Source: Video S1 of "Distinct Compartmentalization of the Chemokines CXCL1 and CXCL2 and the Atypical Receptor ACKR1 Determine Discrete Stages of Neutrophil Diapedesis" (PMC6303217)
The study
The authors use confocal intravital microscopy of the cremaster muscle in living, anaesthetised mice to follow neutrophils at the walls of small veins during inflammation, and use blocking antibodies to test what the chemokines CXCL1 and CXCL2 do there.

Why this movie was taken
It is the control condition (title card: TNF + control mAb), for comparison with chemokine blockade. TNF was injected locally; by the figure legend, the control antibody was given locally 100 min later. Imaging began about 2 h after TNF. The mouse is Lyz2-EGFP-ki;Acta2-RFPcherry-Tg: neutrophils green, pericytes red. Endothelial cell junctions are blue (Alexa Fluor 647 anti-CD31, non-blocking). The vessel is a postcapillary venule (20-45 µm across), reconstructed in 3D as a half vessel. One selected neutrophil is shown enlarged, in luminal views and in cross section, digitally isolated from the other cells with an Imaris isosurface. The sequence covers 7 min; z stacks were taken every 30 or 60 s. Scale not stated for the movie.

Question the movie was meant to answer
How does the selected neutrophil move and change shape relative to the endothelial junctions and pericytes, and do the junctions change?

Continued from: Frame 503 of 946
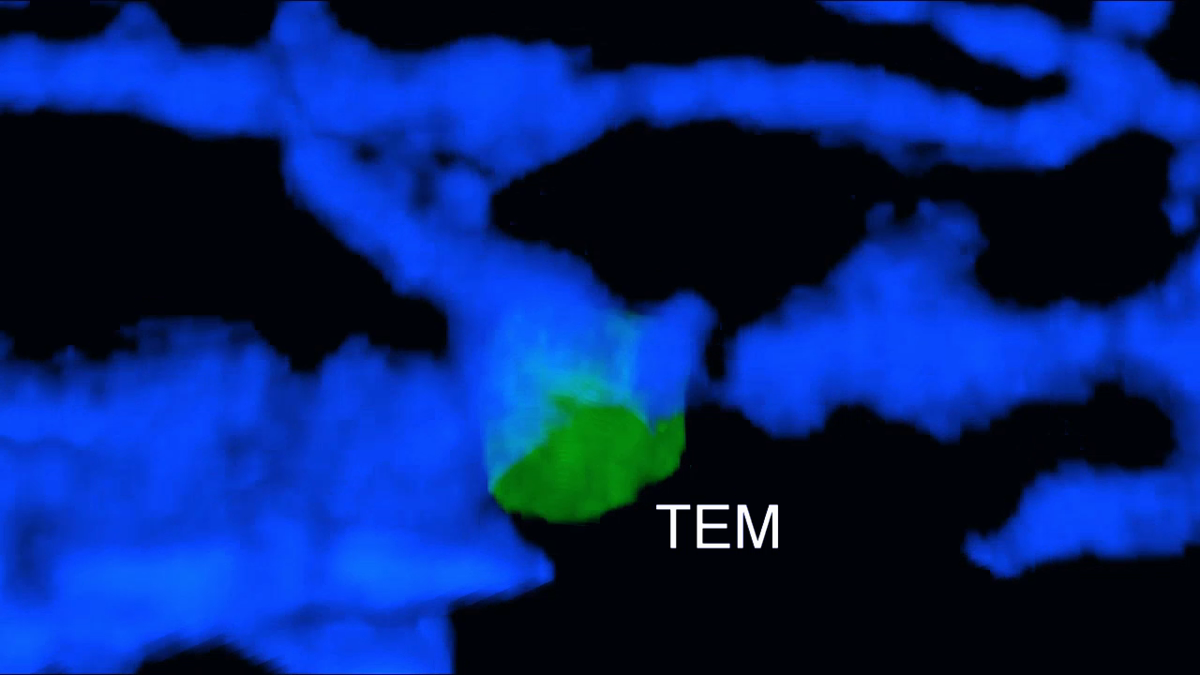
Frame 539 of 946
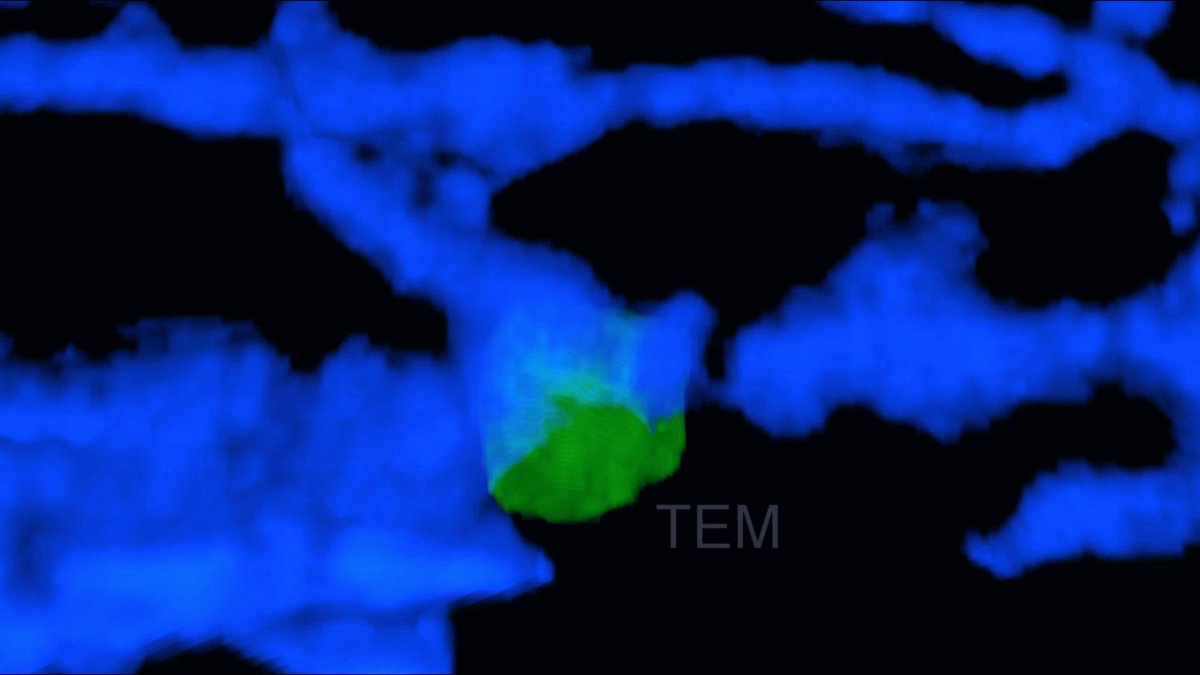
Neither the neutrophil nor the endothelium changes: the cell keeps the same outline, half veiled by CD31 signal, and the narrow break beside it keeps its faint lower bridge. The view is held on one stack, so this shows neither a pause by the neutrophil nor a stall in junction closure.

Only the authors' "TEM" label fades, which probably marks the end of the step they call transendothelial migration. That agrees with the loss of the luminal lobe, but it is their interpretation, and a cross section must still show the whole cell beneath the endothelium.

If it is there, the neutrophil now faces the basement membrane and pericyte sleeve, where cells in other venules crawl before finding a gap. Later stacks should show whether it moves off along the wall and whether the CD31 break fills in, which would separate true resealing from a tilt of the wall.

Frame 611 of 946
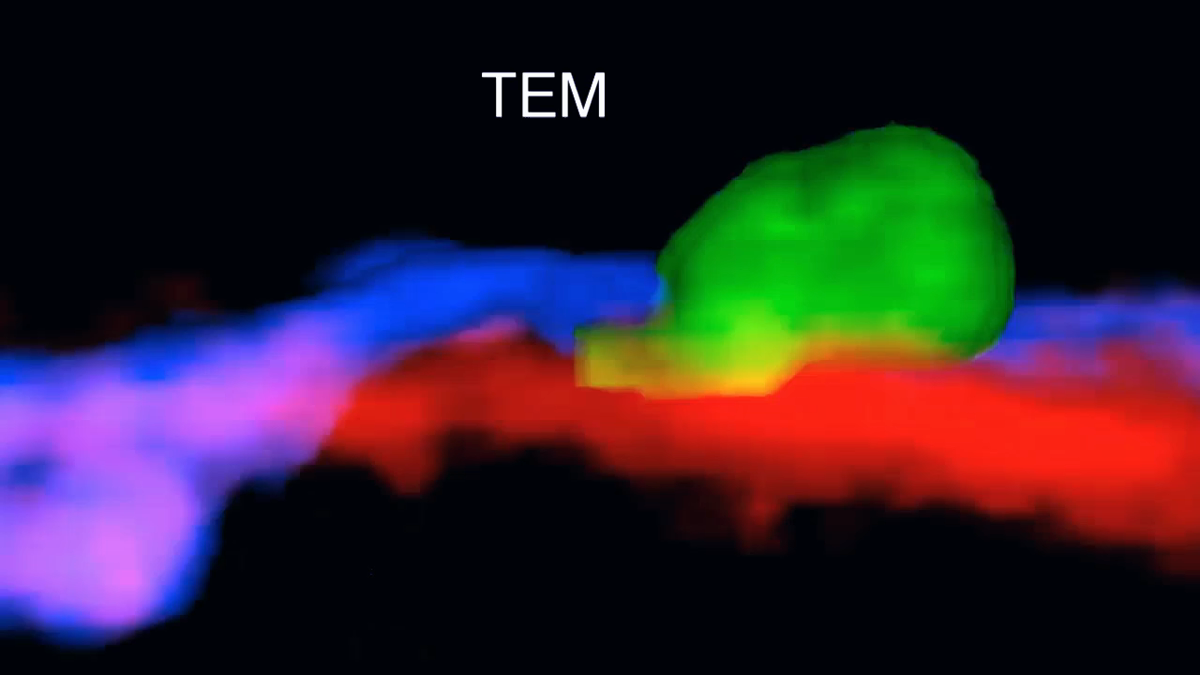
Seen in cross section, the neutrophil is at an early stage of crossing: most of its body still bulges into the lumen, while a thin, flat foot reaches past the end of the CD31 layer and lies between endothelium and pericytes. The sequence has evidently been restarted from an earlier stack, so the cell has not backed out into the lumen.

This supports the earlier inference that a small process leads the way beneath the junction. Actin polymerisation probably drives it, with the bulky nucleus and cytoplasm still to follow. CD31 signal stops at one flank of the cell and resumes beyond the other, as expected if the neutrophil plugs the opening.

The pericyte layer runs unbroken beneath, and its signal blends with the foot. That suggests close apposition, but axial blur could produce the same overlap, and the foot's square end is probably a reconstruction edge. No pericyte gap or exit is visible here.

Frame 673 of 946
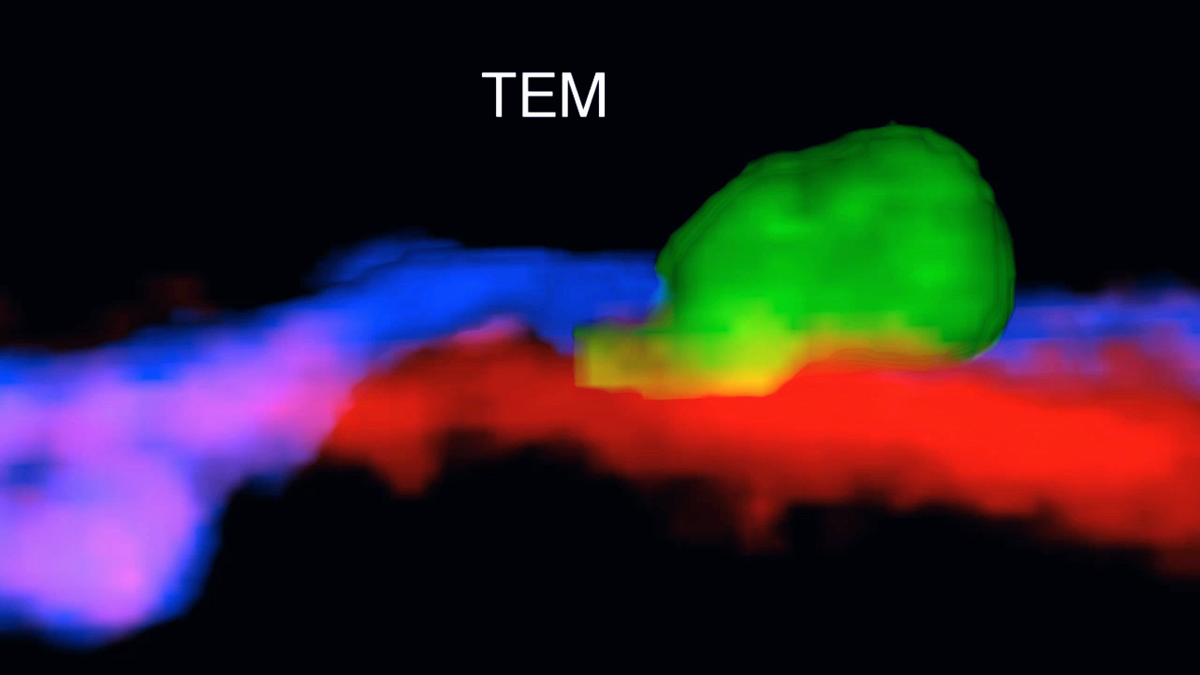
The neutrophil, endothelium and pericytes do not change: the cell keeps its large luminal body and thin subendothelial foot, and the CD31 and pericyte layers hold their shapes. The view appears held on a single stack, so this is not evidence that the neutrophil has stalled partway through.

My earlier reading of the CD31 interruption as the plugged opening was too firm. The interruption is about as wide as the whole cell body, whereas the break seen from the lumen was narrower than the departing tail lobe. Much of the interruption is probably weakly labelled endothelial cell body, or border hidden by the neutrophil, with the true pore confined to where the foot passes beneath the CD31 edge.

If so, the next stacks should show the foot swelling between endothelium and pericytes as the luminal body empties into it.

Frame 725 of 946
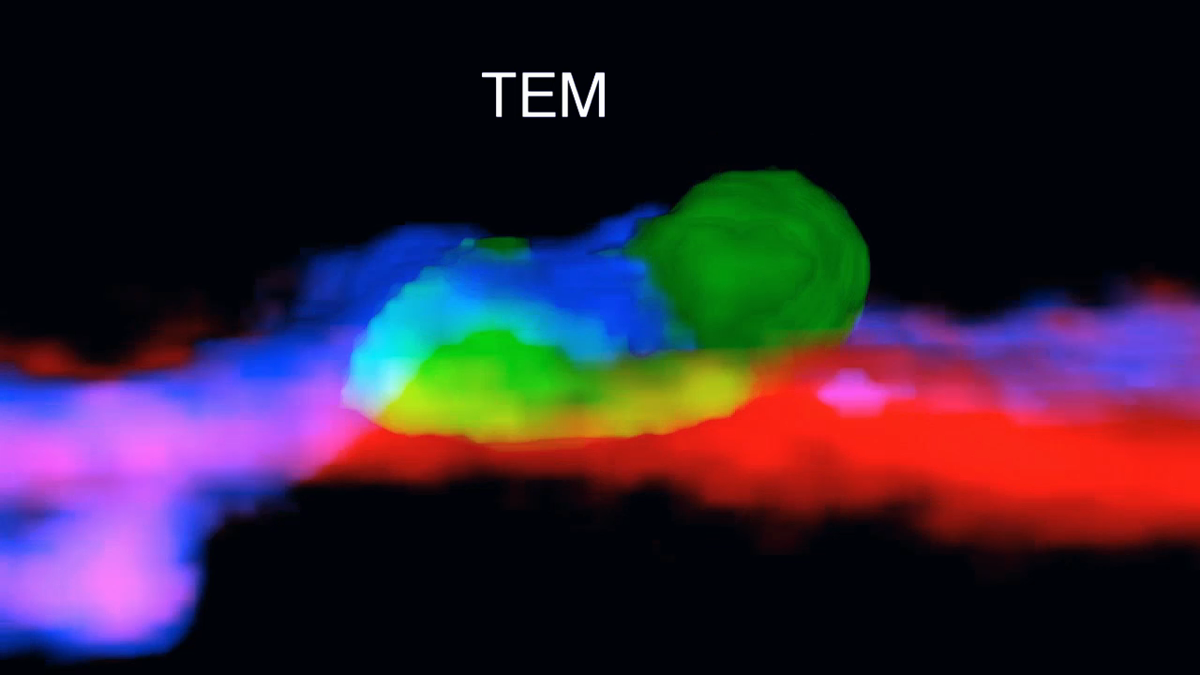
The neutrophil is transferring its body through the endothelium. Over successive stacks, its foot first lengthens as a thin tongue between the CD31 layer and the pericytes, then its far end thickens into a lobe while the luminal body shrinks to a ball about two thirds as wide as at the start. The cell becomes a dumbbell joined beneath the CD31 edge, which fits a narrow pore better than a body-wide gap and gives the cross-sectional support the luminal views lacked. Actin-driven protrusion probably opens the path, with rear contraction then pushing cytoplasm and the deformable nucleus through, though no nuclear marker shows when the nucleus passes.

The CD31 layer arches over the swelling lobe, so the endothelium appears to be lifted, probably stretching against the stiffer wall below. A small patch of neutrophil surface shows at the top of this dome; a similar spot came and went two stacks earlier, and both match the patch seen within the CD31 veil from the lumen. Stretched endothelium too thin to register is a likelier cause than a second breach. The pericyte layer stays continuous and no process emerges beyond it, so the cell is spreading along the sleeve rather than leaving the venule.

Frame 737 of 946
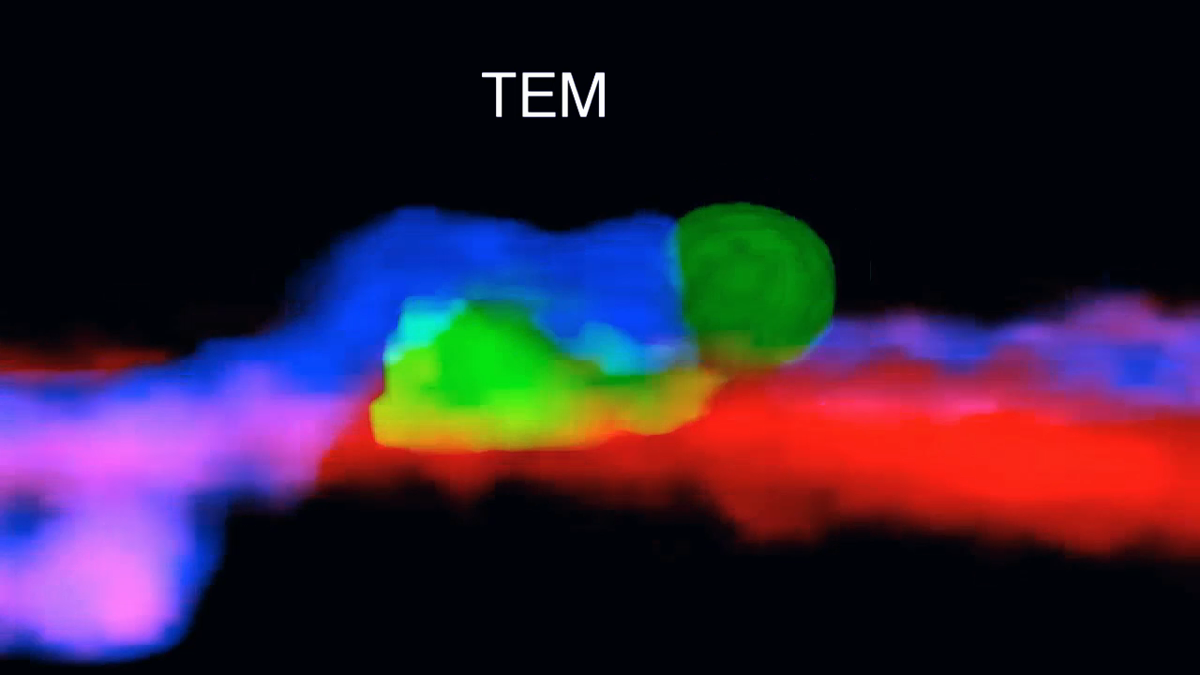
The neutrophil is emptying its luminal part into the space beneath the endothelium. After a held stack, a single step (30 or 60 s) shrinks the luminal ball by roughly a third in width. The ball now meets the subendothelial lobe only through a thin neck at the edge of the CD31 layer, as expected of a cell passing a narrow pore. Rear actomyosin contraction probably dominates now, because the front does not advance along the pericytes. The CD31 dome rises over the lobe in the same step, so at least some of the ball's cytoplasm has probably entered the lobe behind the CD31 signal that veils it.

CD31 now covers the dome without a break, and the patch of neutrophil surface at its top has gone again, which further weakens the idea of a second breach. The pericyte layer remains continuous beneath the lobe.

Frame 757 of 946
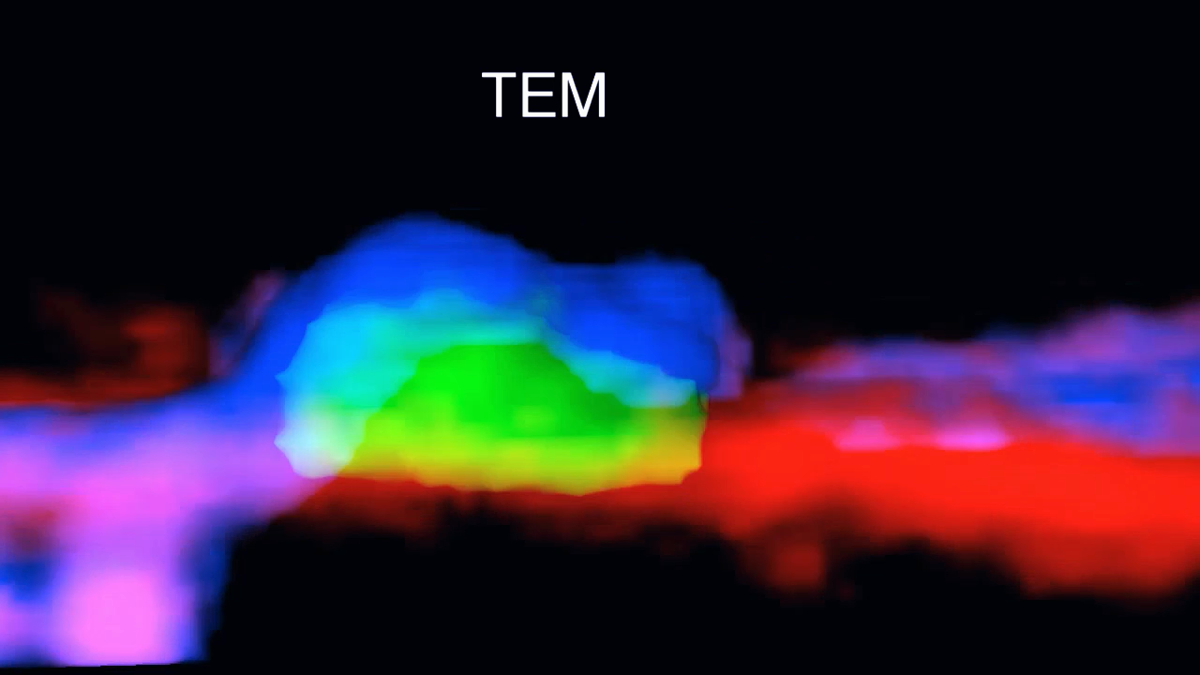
The neutrophil has completed its crossing. After a held stack, one step (30 or 60 s) removes the whole luminal ball and its neck, and the subendothelial body becomes longer and thicker, so the last contents most likely passed through the pore rather than being shed into the blood. This supplies the cross-sectional proof that the luminal views lacked. The abrupt finish fits rear actomyosin contraction, but the front also extends farther under the CD31 layer, so protrusion probably contributes too.

The CD31 layer still arches over the cell, then ends at a free edge above its trailing end. A short CD31-poor interval follows, where the ball had sat, which matches the narrow break seen from the lumen and is probably the pore before resealing. The pericyte signal looks thinner beneath the cell, perhaps because the sleeve is pressed or because the signals overlap. No process emerges beyond it, so the neutrophil has crossed the endothelium but has not left the venule wall.

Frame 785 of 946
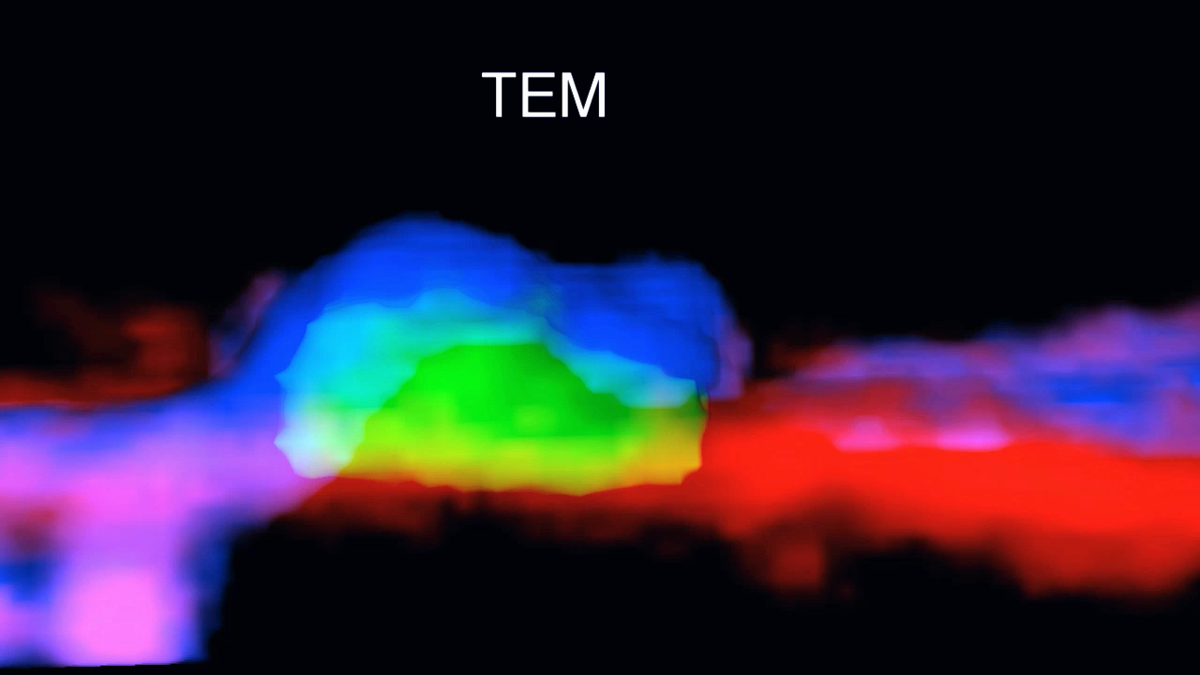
The neutrophil, endothelium and pericytes do not change: the cell keeps its full body beneath the arched CD31 layer and above the pericytes, and the CD31-poor interval beside its trailing end stays the same width. The view is held on one stack, so this shows neither a pause beneath the endothelium nor a delay in resealing.

My last note tied that CD31-poor interval too firmly to the pore. In cross section, a weakly labelled endothelial cell body would look the same, and only its position beside the cell's blunt trailing end, where the luminal ball was last seen, favours the pore.

The next stacks should help separate these readings: a pore should fill with CD31 signal as the endothelial cells rejoin, whereas a cell body should stay dim. If the neutrophil starts crawling along the pericytes, the endothelial dome should travel with it and flatten behind.

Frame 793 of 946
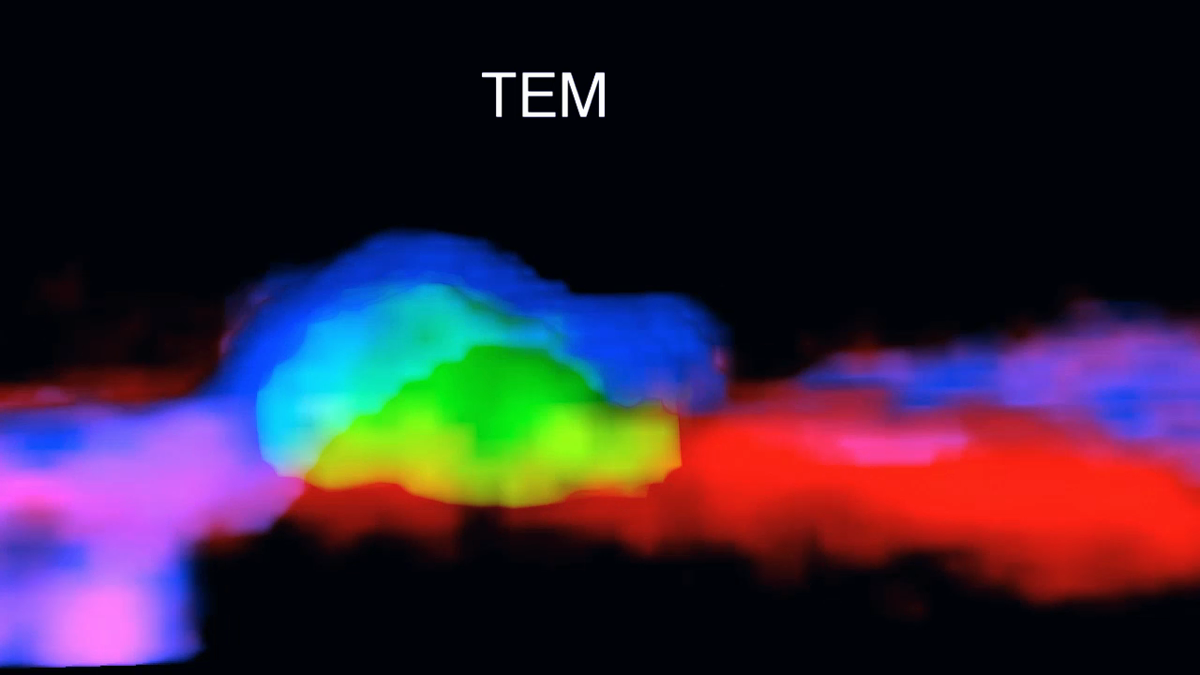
The neutrophil now appears to be reshaping in place beneath the endothelium rather than crawling away. After a held stack, one step (30 or 60 s) thins its trailing end while the middle becomes deeper, which fits rear contraction moving contents forward within the cell. The cell shifts slightly along the venule, but neighbouring wall shifts by a similar amount, so most of that is tissue movement.

The endothelium settles over the thinner tail: the CD31 layer there drops more than the rest of the dome, as a flexible sheet relaxing over its occupant would. The CD31-poor interval behind the tail has not filled, so this plane gives no evidence of resealing and still cannot distinguish a pore from a weakly labelled cell body.

The neutrophil's underside bulges toward the pericytes, whose signal is thin below its middle. It may be pressing on the sleeve or resting over a sparse region, but no process passes beyond it.

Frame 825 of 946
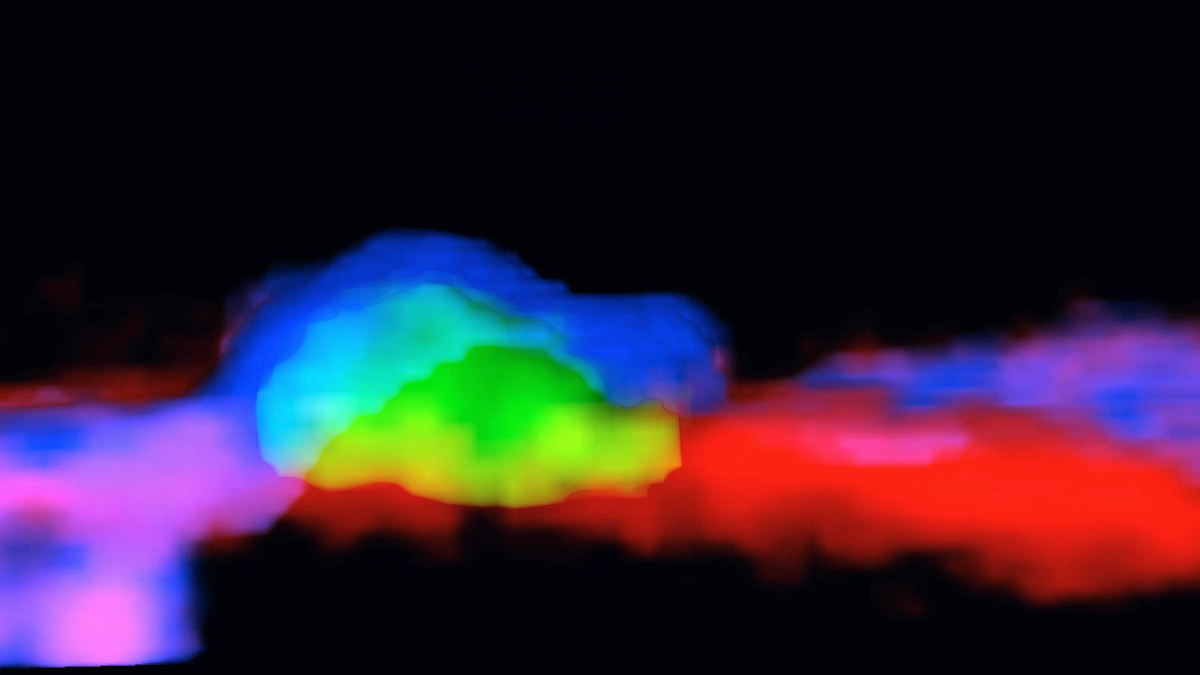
The neutrophil, endothelium and pericytes do not change: the cell keeps its thinned tail and deep middle beneath the CD31 dome, and the CD31-poor interval behind it stays open. The view is held on one stack while the "TEM" label fades, so this shows neither a resting cell nor stalled resealing.

The label fades one step after the tail cleared in both replays, so this is probably the same stack in which the luminal view showed the break crossed by a faint bridge at its lower end. If so, the endothelium may have begun closing at one edge of the pore while this plane still cuts an open part, though a weakly labelled cell body remains possible.

Across the stacks shown, the neutrophil moved only from lumen to subendothelial space, with no visible return. That one-way crossing is the reference for chemokine blockade, but one cell cannot show which chemokine directed it. Exit past the pericytes has not been seen.

